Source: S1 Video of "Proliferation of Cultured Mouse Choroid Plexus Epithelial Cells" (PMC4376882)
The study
The authors grow primary choroid plexus epithelial cells (CPECs) from 4- to 10-day-old mouse pups as confluent monolayers, treat them with Ara-C to remove dividing non-epithelial cells (about 90–95% CPECs remain), and test how the cells respond to outside cues such as a scratch wound or growth factors.

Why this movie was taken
It is the basic live recording of a scratched monolayer. The scratch was made by hand with a 2 mm microspatula, then the dish was washed and given fresh medium; no added growth factor is mentioned for this movie. Single panel, grey phase/transmitted-light image, no fluorescent marker; probably wild-type (CD1) cells, though the genotype is not stated for this file. 10X objective; frames every 15 or 20 min; no scale bar. The printed clock runs from 00:00 to 002:00:00, most likely days:hours:minutes (about 48 h), but its units are not labelled. White arrows were added by the authors.

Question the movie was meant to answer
How do the cells in and around the scratch behave over time, in position, shape and number?

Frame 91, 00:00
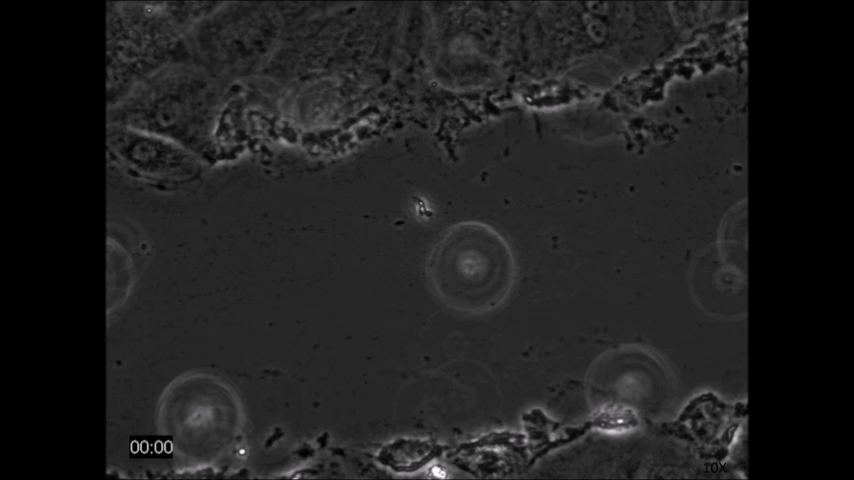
Choroid plexus epithelial cells form the single-layered blood–CSF barrier of the brain ventricles. In vivo, tight junctions seal neighbouring cells together while apical pumps and channels drive cerebrospinal fluid secretion, and the mature epithelium renews itself very slowly (PMC2964622). Here the cells, taken from mouse pups, have rebuilt a flat confluent sheet, largely cleared of dividing contaminants by Ara-C. The scratch takes away neighbours and cell–cell contacts along two edges and exposes open substrate. The experiment asks whether these normally quiet cells can respond by spreading, migrating, changing shape or dividing.

At this moment the sheet is freshly wounded and has not visibly begun to respond. The broad gap holds no clearly spread cells, only scattered specks and one small refractile fragment; the large concentric rings are diffraction patterns from something out of focus, not cells. Both margins are ragged and lined with dark, granular, partly bright clumps, probably crushed or retracted cells and torn matrix, and no broad lamellipodia reach onto the bare surface. Behind the upper margin the sheet remains, with broad, flat cells and some discernible nuclei, and one elongated cell lies along the edge. These surviving cells are the likely source of any repair, though a small Ara-C-resistant non-epithelial fraction could also contribute.

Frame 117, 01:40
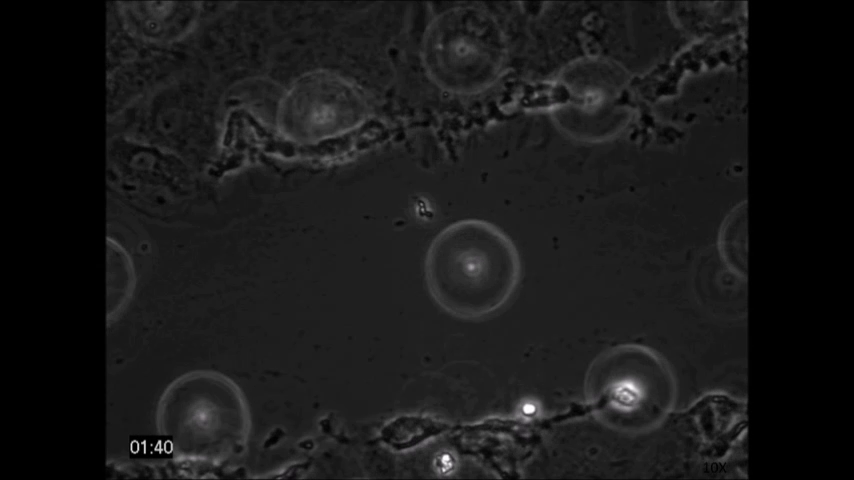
The first surviving cells are starting to respond, within about 100 minutes if the clock reads hours and minutes, and they do so by spreading rather than travelling. The elongated cell on the upper margin loses its bright phase halo, which means it has thinned, and a faint, thin sheet now extends past its old border onto bare substrate. Losing a neighbour probably freed this edge for Rac-driven actin assembly and new matrix adhesions, as in other wounded epithelia. Most of the gap is still empty.

On the lower margin, damaged-looking material contracts instead. A ragged dark clump gradually condenses into a small, bright, round body, and the lens-shaped cell nearby rounds up and brightens, shifting slightly toward the gap. Loss of adhesion or death after the scratch fits best, especially for the small body. Mitotic rounding is less likely, since neither divides, but the larger cell could still recover and respread.

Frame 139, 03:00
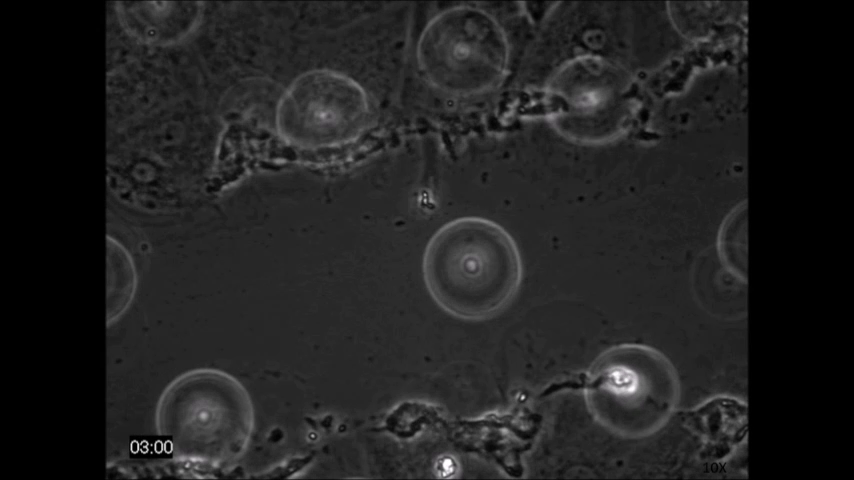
Spreading now appears to involve both margins, though the cells send out thin lamellae before their bodies advance. From the lower margin, a very faint curved front reaches onto bare substrate by 03:00, ahead of the dark strand. That strand tears free of the neighbouring clump and shifts toward the gap with its attached bright cell, while the clump contracts. A lamella pushing underneath would explain this, although elastic recoil of torn matrix could also contribute.

At the upper margin, faint streaks now reach the small refractile fragment in the gap, which moves slightly back toward the sheet. A lamella has probably touched it and is drawing it rearward by actin flow, as spreading cells commonly do with attached particles.

The small round body at the lower margin shrinks steadily to a speck without dividing or respreading, which strengthens the reading of a dying cell or fragment. The larger bright cell stays rounded, so its fate is still open. Most of the wound remains bare.

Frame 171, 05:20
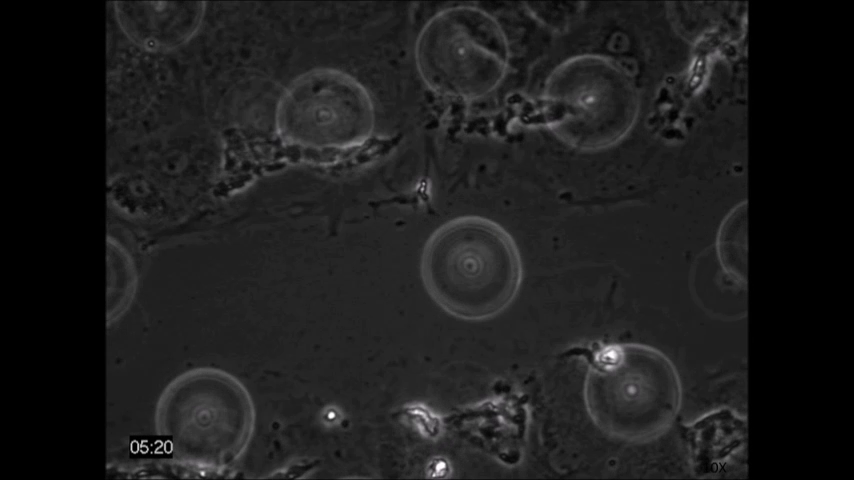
Spreading now dominates at both margins, and the cells' true leading edges lie well ahead of the debris line. From about 04:00, the upper cells build dark, wispy, partly branched ridges on formerly bare substrate. By 05:20 these form a broken front reaching past the refractile fragment, probably ruffles or thickened lamellar borders formed by actin assembly and new adhesions. From the lower margin, the faint curved front moves farther into the gap, and granular cytoplasm appears behind it, so cell bodies may be starting to follow.

The spreading cells probably also pull on the material above them. The upper debris strand tears apart, first near its far end and later in the middle, and the fragment shifts slightly farther back, which supports rearward transport. Another lower clump contracts into a bright, compact body, and scattered material nearby condenses into a small round one, more like detaching or dying remnants than mitosis. The larger rounded cell is displaced toward the gap but does not respread. No division is visible, and a wide bare strip remains.

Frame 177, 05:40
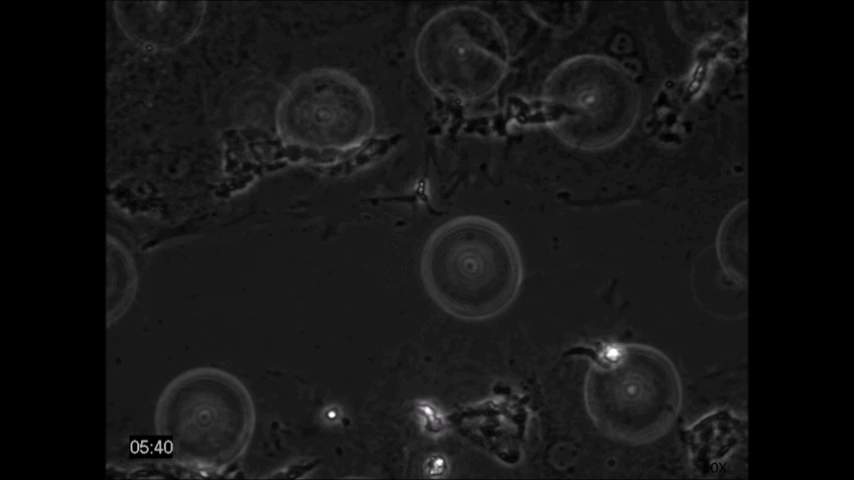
The edge cells keep remodelling their lamellae over this single 20-minute step, but neither sheet clearly advances. At the upper margin, the dark ridges beside the refractile fragment change shape: one becomes thinner and straighter, while the short tail on the gap side bends away from the fragment. Such quick rearrangement fits ruffles or folds being built and dismantled by actin turnover, rather than fixed fibres. The faint front within the gap is harder to see, but the whole image is dimmer, so this is not evidence of retraction.

At the lower margin, the larger rounded cell tightens into a smaller, brighter body and shifts slightly toward the gap with its dark strand. The elongated bright body beside the debris clump also draws in its outer end. Both are probably losing adhesion and contracting, perhaps as they die. Continued compaction makes recovery of the larger cell less likely, though mitotic rounding cannot be excluded without seeing its outcome. No division is visible.

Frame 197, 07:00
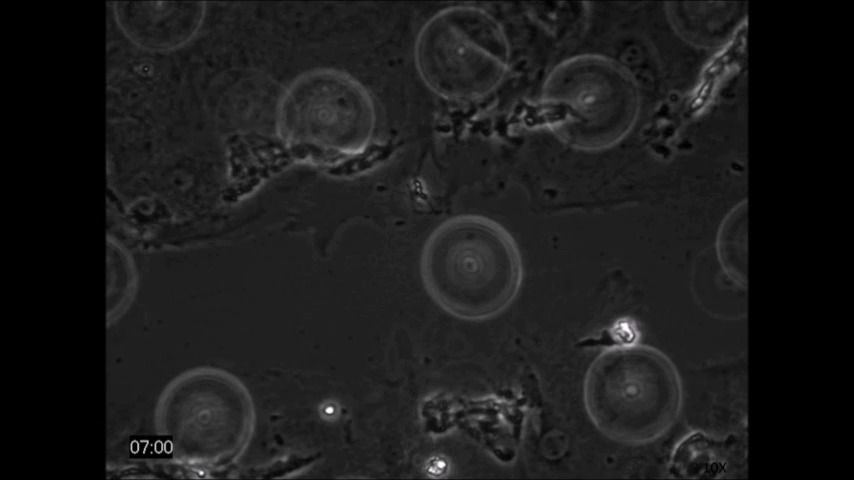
The edge cells now advance unevenly, and their bodies begin to follow. From the upper margin, a smooth scalloped front becomes distinct on formerly bare substrate from about 06:20. By 07:00 pointed tips reach into the gap with concave bays between them, close to the refractile fragment. The tips probably hold firm adhesions while the thin edge between them lags. In other epithelia, convex edges tend to crawl with lamellipodia and concave ones to close by actin-bundle contraction (PMC12527913); actin is not seen here. The fragment's long side process disappears as the dark ridges rearrange, supporting transient ruffles or folds rather than fixed fibres.

A flat nucleus beside the lower debris clump and another behind the upper margin each shift roughly half a nuclear width gapward, an early sign of true translocation. From the lower margin, dark ruffles ahead of the rounded cell change shape at nearly every step, so an active lamella extends beyond it. That cell and its strand move farther into the gap, probably carried by spreading cells beneath. It also looks larger and less compact, so its continuing compaction no longer counts against recovery, though it has not respread.

The bright body beside the debris clump abruptly loses its refractility between 06:00 and 06:20, leaving granular material against the clump. Lysis or partial detachment fits better than respreading, as no lamella clearly emerges from it. No division is visible.

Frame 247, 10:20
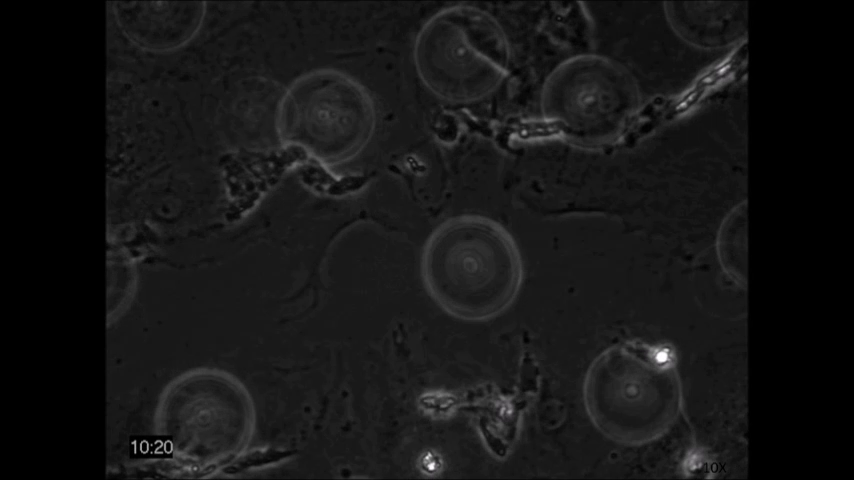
The sheets keep closing the gap unevenly, probably because the front advances fastest where adhesion or protrusion is strongest. From the upper margin, a tongue beside the large arc reaches well into the gap by 10:20, tipped with branching, ruffle-like ridges, while the concave arc itself barely moves, held between advancing points. From the lower margin, dark ridges and granular material beside the debris clump also extend farther out. Cell bodies follow on both sides: the flat lower-side nucleus and the upper-side nucleus each advance about one nuclear width in these 200 minutes, so the cells are crawling as well as spreading.

The debris shows mixed forces. The refractile fragment moves back toward the debris line, while parts of the upper strand shift gapward, probably on advancing cells. The larger rounded cell moves gapward until about 08:00, then sideways and back, compact and bright, so steady forward carriage no longer explains it.

The small round body on the lower side abruptly loses its brightness between 08:40 and 09:00, leaving specks, which fits lysis or detachment. Another lower clump rounds up on a thin tether, probably a retraction fibre or matrix strand. No division is visible.

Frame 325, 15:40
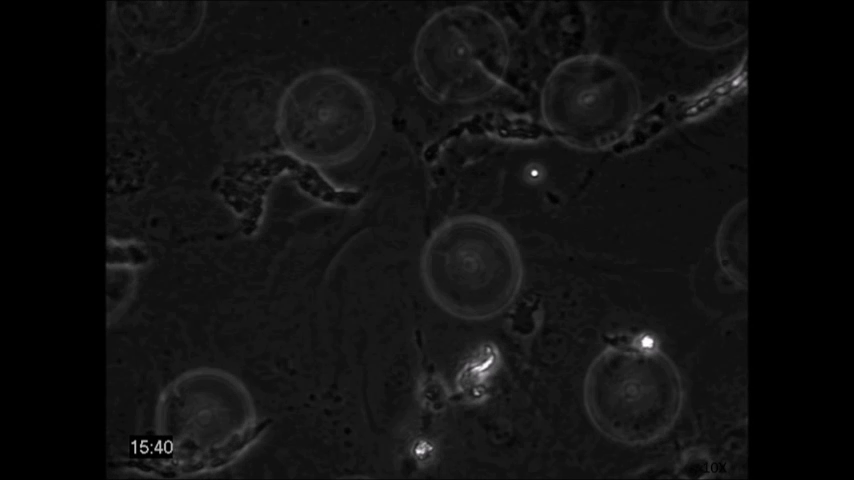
The cells keep bringing their bodies forward behind the lamellae. On the lower side, the flat nucleus with distinct nucleoli beside the debris clump advances steadily, by a little over one nuclear width between 10:20 and 13:40. It then speeds up to roughly twice that rate, covering a similar distance by 15:40, together with the dark granular structure ahead of it. A second nucleus behind it also moves gapward once it becomes visible from about 12:20. The upper-side nucleus advances until about 13:20 and then pauses. This is true translocation of several cells, probably driven by traction through new adhesions and actomyosin contraction behind the front.

The clump coils into a compact, bright body and is carried the same way, probably by the cells beneath. The larger rounded cell also shifts gapward again, still without respreading.

From the upper side, the sharp ridge facing the gap fades mostly between 13:40 and 14:40, while faint texture appears across formerly smooth substrate. Opposing lamellae may have met there and relaxed their ruffles, but no cell–cell junction is resolved and the image is dimmer. The concave bay nearby keeps its edge. The refractile fragment merges with the upper debris line by 13:00, completing its rearward transport. A tiny bright body appears on that side by 14:40, perhaps a dying remnant; no division is visible.

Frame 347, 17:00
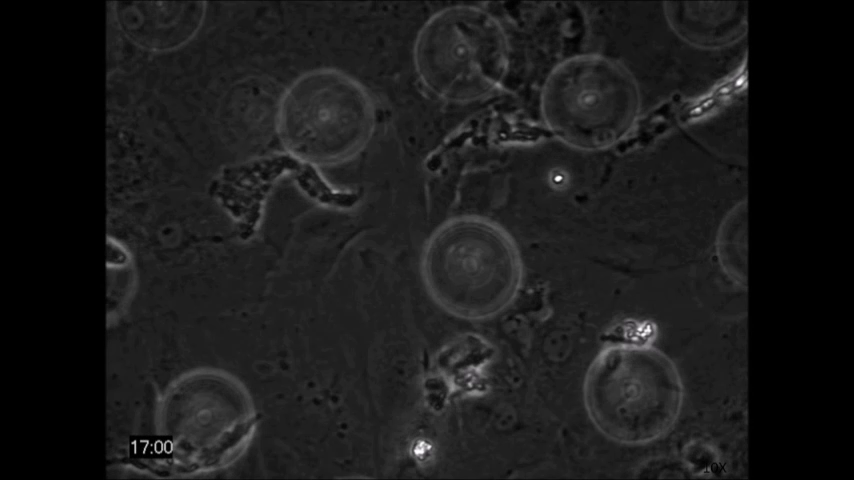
The wound cells keep reshaping the thin sheets that now cover much of the gap, while their bodies take turns moving. On the lower side, the flat leading nucleus with distinct nucleoli stays almost in place as the dark granular structure ahead of it edges gapward, so that cell's translocation has paused. The second lower nucleus and the upper-side nucleus still advance, each by less than about half a nuclear width. The concave bay on the upper side keeps its edge, but it shortens and grows fainter as new streaks fill the space before it. Folds sharpen below the upper debris, and fine dark streaks appear in the gap from about 16:20. These may be tension folds or overlapping lamellae, but no junction is resolved and the image brightens slightly.

The tiny bright body and a dark speck near it drift sideways together, probably carried on the same moving cell surface.

The coiled body abruptly loosens and loses much of its refractility between 15:40 and 16:00, then hardly changes, fitting lysis or release of tension better than spreading. The larger rounded cell becomes irregular from 16:20 and is a cluster of bright lobes by 17:00. Such blebbing favours death over mitosis or recovery, though only its outcome can settle this. No division is visible.

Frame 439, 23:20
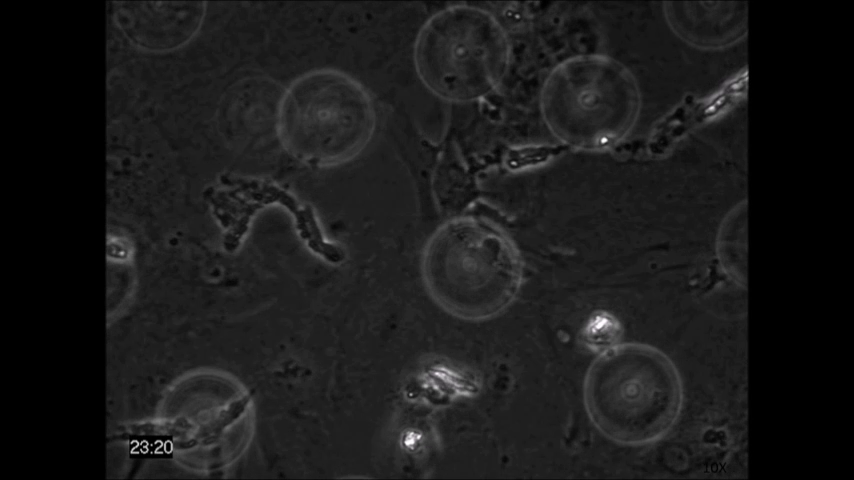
The cells now close the last clear free edge and then rearrange the thin layer that spans most of the wound. On the upper side, the concave bay's edge vanishes between 17:20 and 18:00, leaving streaked texture across it. The upper-side nucleus crosses about one and a half of its own widths toward the gap, and the second lower nucleus about one, so bodies keep moving in behind the lamellae. Ruffling beside the debris end surges around 20:00 to 21:00 and then calms, leaving granular cytoplasm on the gap side. Fine streaks along the gap persist and multiply, which suits sustained tension or overlap where the sheets meet, though no junction is resolved.

On the lower side, the dark granular structure splays into spikes and is gone by 22:00, so it was more likely a ruffling edge than a solid body. The leading nucleus is lost from view beside the rounded cell's strand at about 19:20. Dark granules gather over the second nucleus from about 21:20. Near the arched clump's free end, a rod-like profile shortens and brightens at 20:40 to 21:40, then flattens away by 22:40, probably a brief contraction or ruffle.

The tiny bright body returns to the upper debris by about 22:00, while the neighbouring debris clump bends gapward, mostly after 20:00.

The blebbing cell trails a dark strand, then draws back into one compact body by 23:20. It neither respreads nor divides, further favouring death.

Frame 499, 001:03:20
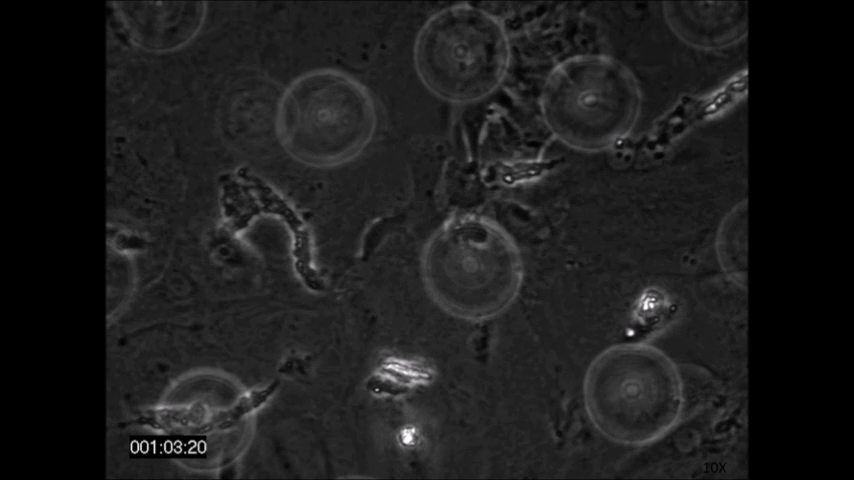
The cells still pull on one another and on the matrix after the thin layer has spanned most of the wound, but their bodies have stopped advancing on the upper side. The upper-side nucleus, beside the arched clump, halts early in the interval and then moves back from the gap by most of a nuclear width between 02:20 and 03:00 on day 2. Loss of a front adhesion or pull from cells behind would explain this. Bright-edged folds sharpen behind the debris strand, and one strand segment is drawn gapward and separates from its neighbour between 02:20 and 03:20, while the arched clump's free end keeps bending inward. Near that clump, a dark crescent appears from about 01:20 and strengthens, probably a fresh ruffle or rising cell border.

The fine streaks along the gap mostly fade by 02:00, so they were more transient than the sustained tension I inferred; the cells may have slid or relaxed there. On the lower side, the granules over the second nucleus lengthen into a column and shift gapward, and a debris strand stretches the same way.

The larger rounded cell moves up into the gap, blebs into bright lobes again by 01:20, then sheds a small body on a dark tail. Repeated fragmentation further favours death. The tiny bright body also dims. No division is visible.

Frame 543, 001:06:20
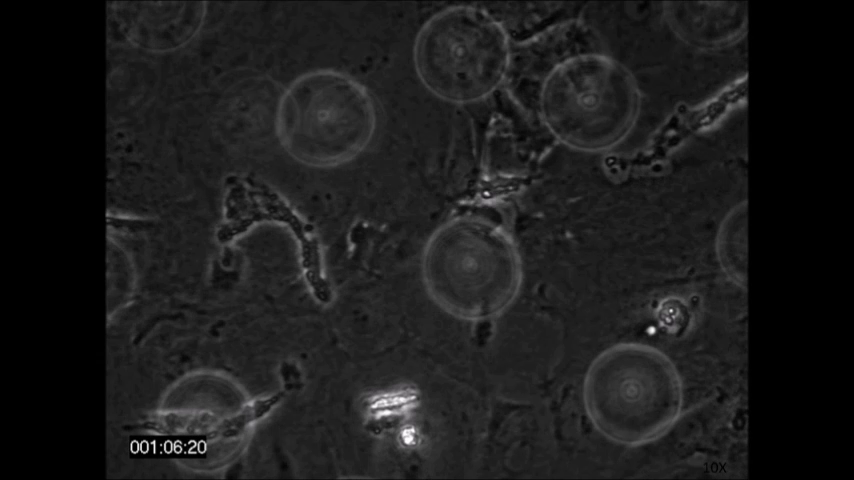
The cells in the spanned wound keep ruffling and pulling, although their net advance is small. The dark crescent near the arched clump narrows, moves away toward the upper debris between 03:20 and 05:40, then disappears. This favours a travelling ruffle or withdrawing lamella over a fixed cell border. A new irregular, bright-edged ruffle rises beside the clump between 05:40 and 06:20, so nearby protrusion restarts quickly.

Upper-side folds straighten into taut lines as the detached strand segment shifts gapward and sideways, probably pulled by actomyosin contraction and moving cells beneath. On the lower side, by contrast, the bright striated body moves back from the gap, while the small bright body behind it stays put. Traction or surface flow is therefore local, not uniformly gapward.

The larger blebbing cell drifts sideways with its shed fragment and, mostly from 05:20, dims into a vesicle-filled sphere. Membrane failure after blebbing fits well, making mitosis or recovery still less likely. No division is visible.

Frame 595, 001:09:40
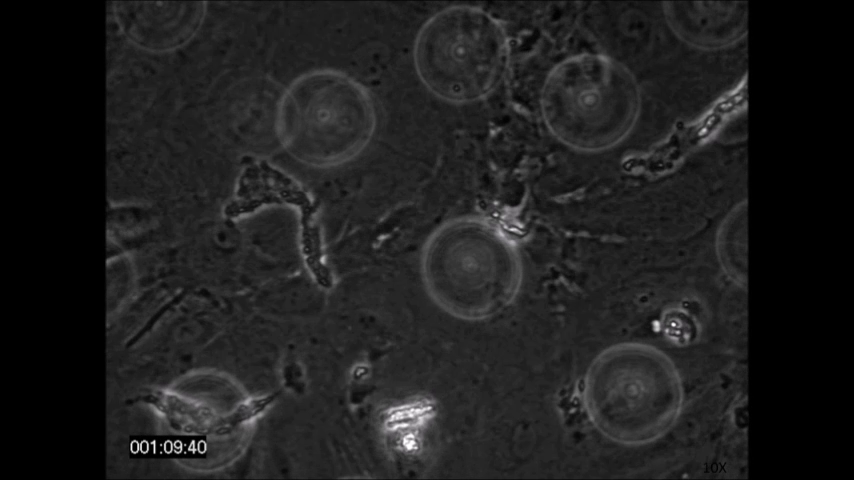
The cells keep the spanned wound under shifting tension, and on the upper side that tension appears to give way. The taut folds running back from the detached strand segment hold until about 08:20, then slacken and break into granular texture. By 09:40 the segment has collapsed into a compact, bright body farther gapward. An anchoring adhesion probably let go, or the cell beneath retracted, since gradual crawling alone would not release the folds so quickly.

Beside the arched clump, the new ruffle breaks into fine streaks by 07:00, changes form at nearly every step and gathers into a small bright patch from 09:00. This supports rapid actin turnover rather than a stable border. A dark crescent nearby at 08:00 is equally brief. Straight dark folds strengthen near the lower-side strand, which sags away from the gap.

The vesicle-filled sphere persists without respreading. A small refractile body with a dark tail appears near the striated body only at 09:40; its identity is open. No division is visible.

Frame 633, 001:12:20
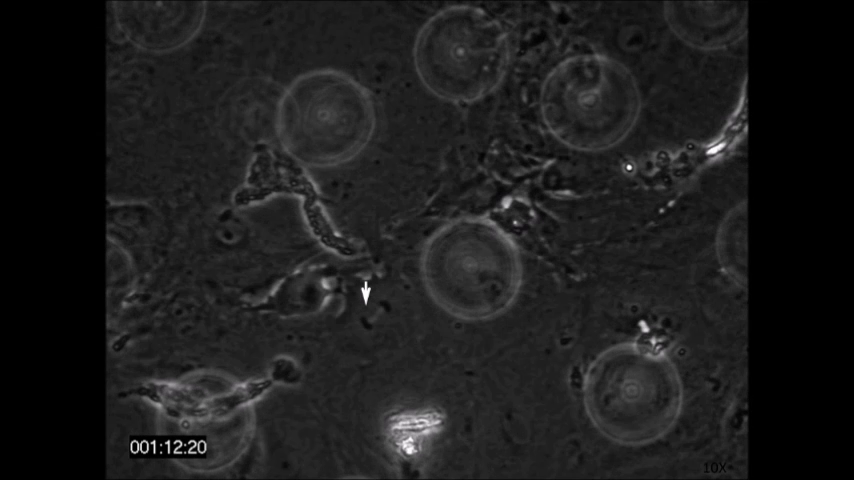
A cell within the repopulated wound divides its chromosomes, the first good sign that repair here includes proliferation as well as movement. Below the authors' first arrow, a flat oval nucleus keeps its two or three dark nucleoli until 11:40. By 12:00 they are replaced by one irregular dark patch, probably chromosomes gathering at metaphase. At 12:20 two short, dark, curved bars face each other across a paler zone, about one nuclear width apart. This is the expected look of sister chromosome sets pulled apart in anaphase, although daughter cells are not yet visible. The cell stays rather flat, so my earlier "no division" notes, which leaned on bright rounding, could have missed similar events. Its epithelial identity is likely but unmarked.

Nearby, a lens-shaped, bright-edged cell profile stands up abruptly between 12:00 and 12:20, perhaps a contracting cell or a large ruffle. The arched clump's free end reverses its inward bend and swings outward, so local traction has changed direction.

The vesicle-filled sphere collapses from about 10:40 into an irregular remnant and drifts back from the gap, strengthening the case for death. The upper debris end loosens into vesicles.

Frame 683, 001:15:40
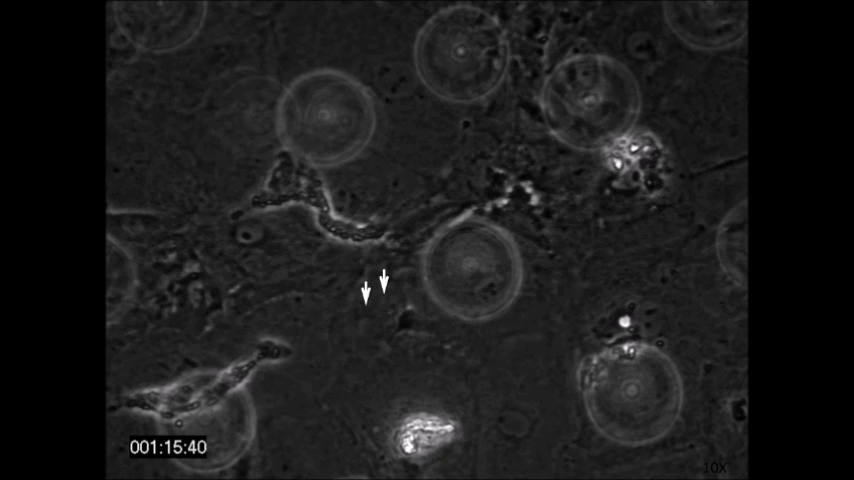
The cell beside the authors' arrows completes chromosome separation. Its two dark sets hold about one nuclear width apart and become shorter and blurrier through 13:00, when a second arrow marks the other set. They are still a pair at 13:20 and have nearly faded by 13:40. This order and pace, about an hour and a half from the last nucleoli, fit anaphase followed by chromosome decondensation in two flat daughters. No cleavage furrow or daughter outline is resolved, so division of the cytoplasm is inferred. Dark patches nearby at 14:00 and 15:40 are too brief to identify as nuclei.

The lens-shaped profile collapses to a small bright patch by 12:40 and then fades, so a large ruffle is likelier than a contracting cell. Across the gap, bright processes branch and lengthen until 15:00, then break into granules by 15:40, again suggesting rapid actin turnover or release of tension.

The upper debris strand draws in from its far end, mostly by 14:00, and coils into a compact clump; a lost anchor plus traction from cells beneath would explain this. The arched clump's free end keeps swinging outward. The dead cell's remains stay low and bright in place, with the small bright fragment still beside them. On the lower side, the debris strand straightens toward a dark granular clump at its tip, which flattens and moves gapward.

